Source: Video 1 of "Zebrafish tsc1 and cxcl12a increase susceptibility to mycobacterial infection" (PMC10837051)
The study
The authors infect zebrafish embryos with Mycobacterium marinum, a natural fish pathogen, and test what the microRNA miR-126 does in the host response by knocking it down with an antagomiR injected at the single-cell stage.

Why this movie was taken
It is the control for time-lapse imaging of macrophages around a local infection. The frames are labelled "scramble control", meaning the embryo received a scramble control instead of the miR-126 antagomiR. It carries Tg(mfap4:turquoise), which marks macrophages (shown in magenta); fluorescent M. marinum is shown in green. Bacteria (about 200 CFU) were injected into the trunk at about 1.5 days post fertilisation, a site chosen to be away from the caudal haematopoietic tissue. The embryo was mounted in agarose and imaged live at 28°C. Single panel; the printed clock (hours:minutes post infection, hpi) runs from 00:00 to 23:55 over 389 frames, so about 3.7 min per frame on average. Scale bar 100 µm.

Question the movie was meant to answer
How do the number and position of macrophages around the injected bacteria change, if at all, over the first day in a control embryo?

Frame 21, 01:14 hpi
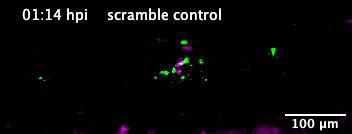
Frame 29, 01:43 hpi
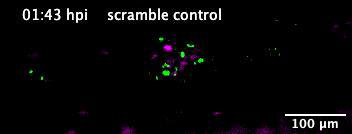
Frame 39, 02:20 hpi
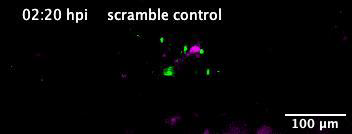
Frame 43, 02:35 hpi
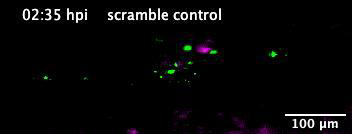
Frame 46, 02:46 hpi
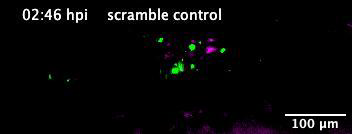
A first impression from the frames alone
Bacteria are shuttled quickly in both directions by carriers without visible mfap4. Seen: from about 00:55 compact bacterial masses leave the deposit at about 10-16 µm/min. One goes about 170 µm out, turns and is back beside the deposit by 04:15 (03:38-04:15). They carry no clear mfap4 signal. Mfap4-positive cells here crawl at about 2-5 µm/min. Known: M. marinum has no flagella, so a host cell must move it, and neutrophils crawl faster than macrophages in other zebrafish work. Inference: unlabelled neutrophils, or macrophages with a dim reporter, pick bacteria up, spread them and sometimes bring them back in the first hours, before macrophages control the site. The return trips are the unusual part, because they make early carriage a two-way traffic rather than simple escape.

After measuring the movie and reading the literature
Fast unlabelled carriers move bacteria both ways
In one filmed fish embryo, small packets of bacteria ran away from the injection site, once came back, and twice ran past it, faster than the labelled macrophages usually crawl and without visible macrophage label.

What cannot be tested comes first: no movie here labels neutrophils and bacteria together, so the identity of the carrier is inferred.

Mycobacterium marinum cannot swim (established knowledge), so a packet that crosses tissue and turns round is probably inside a host cell. I hand-checked six fast runs in the control embryo. Four leave the deposit: two exit the field, one is lost near the right side, and one returns. That one goes 169 um left in four frames, turns beside a stationary bacterial spot and is back at the deposit edge by 04:15. It overlaps the stationary spot for a single frame, so its identity is very likely but not certain. The other two runs, at 09:15 and 10:21, cross more than 400 um in opposite directions at 14-16 um/min and pass the deposit without stopping. Stationary bacteria stay put, which excludes drift.

So movement in both directions is real, but return to the deposit is one clear event in four departures. The first reader's time limit is also wrong: traffic persists after nine hours.

Six of six runs lack detectable mfap4. I tested what I could have missed by adding the signal of visible mfap4 detections to each run. In four runs 99-100% would have been detected; in the two brightest only 67% and 51%. Cells dimmer than the display floor remain untestable. Labelled cells seldom exceed 6 um/min, although one track reached 13.7 in a field of several labelled cells and is probably a mis-link.

The knockdown embryo supports this only in part: one tracked inbound packet without mfap4, at 6-9 um/min, and one out-and-back visible only in the kymograph. Ten of its 26 uncurated tracks do have mfap4 signal around them, two of them fast, though possibly mis-joined. Macrophages therefore probably carry bacteria as well.

Neutrophils are the likeliest fast carriers (about 70%). The paper plots neutrophils at trunk sites from the start, and the same laboratory measured their overlap with bacteria from one hour after the same injection. Against this, one study saw no uptake at 2-3 days, and neutrophils leaving a fungal handover averaged only about 2 um/min. Dim macrophages are the main rival (about 22%).

The source paper measures cell area only; Figures 7, 8, 9 and 10 show no packet movement. Early neutrophil contact with M. marinum is known from PMC8055004. What is left is the packets' own movement, with one return and two passes: a new case of a known kind. A neutrophil plus macrophage reporter at 30 s would decide it.

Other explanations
1. Macrophages with dim or silent mfap4: about 22%. For: clipped display, sensitivity only 51-67% in 2 of 6 runs, mfap4-flagged fast tracks in V2, one unexplained 13.7 um/min mfap4 track. Against: 4 of 6 runs would have shown 99-100% of visible mfap4 detections.

2. Different masses entering and leaving focus: about 4%. Against: stepwise paths over 5-10 frames with no competing mass nearby. It can explain single appearances, and swaps at the deposit edge.

3. Flow in vessel, lymph or tissue: about 3%. Against: one reversal, opposite directions at similar levels within about an hour, stationary spots unmoved. No vessel marker, so not directly tested.

4. Stage drift or splicing: about 1%. Against: stationary bacteria hold their place and no duplicate frames were found.

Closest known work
Nearest: PMC8055004 (opened): same lab, same trunk injection of M. marinum, neutrophil overlap with bacteria measured from 1 hpi, time-lapse of neutrophils, and a claim that neutrophils prevent bacterial spread. Left as new: motion of the bacterial packets themselves, their speed, one return, two passes. Its movies were not viewable and may show this.

PMC6746390 (opened): zebrafish neutrophils carry fungal conidia, move faster than macrophages and contribute to spore dissemination; fungi, handover rather than round trips.

PMC5091842 (opened): neutrophils phagocytose M. abscessus at initial sites including muscle; different species, no packet tracking in passages read.

PMC5529371 (opened): no neutrophil phagocytosis of M. marinum seen at 2-3 dpi; a contrast.

PMC9890051 (opened): leukocyte speeds toward M. marinum in tail fin, not cargo.

PMC3413999, PMC4661044 (search listing only): neutrophil reverse migration from wounds. Yang 2012 (PMC3638950) seen only as a citation.

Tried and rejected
Automatic linking made false joins (V1 frames 66-80 chains the returning mass to another right-hand mass; frames 50-57 and 160-172 are mixed; many V2 tracks sit in the crowded deposit), so only runs checked in frames were counted. Peak min(R,B) looked like magenta near every green spot, stationary ones included, so it was replaced by a ratio and a sensitivity test. V3 macrophage speeds were capped by my linking gate and are not used. A second possible V1 turn (frames 54-57) lies at the deposit edge where swaps are possible and is not counted. The idea that traffic stops once macrophages control the site fails: packets still run at 09:15-10:47.

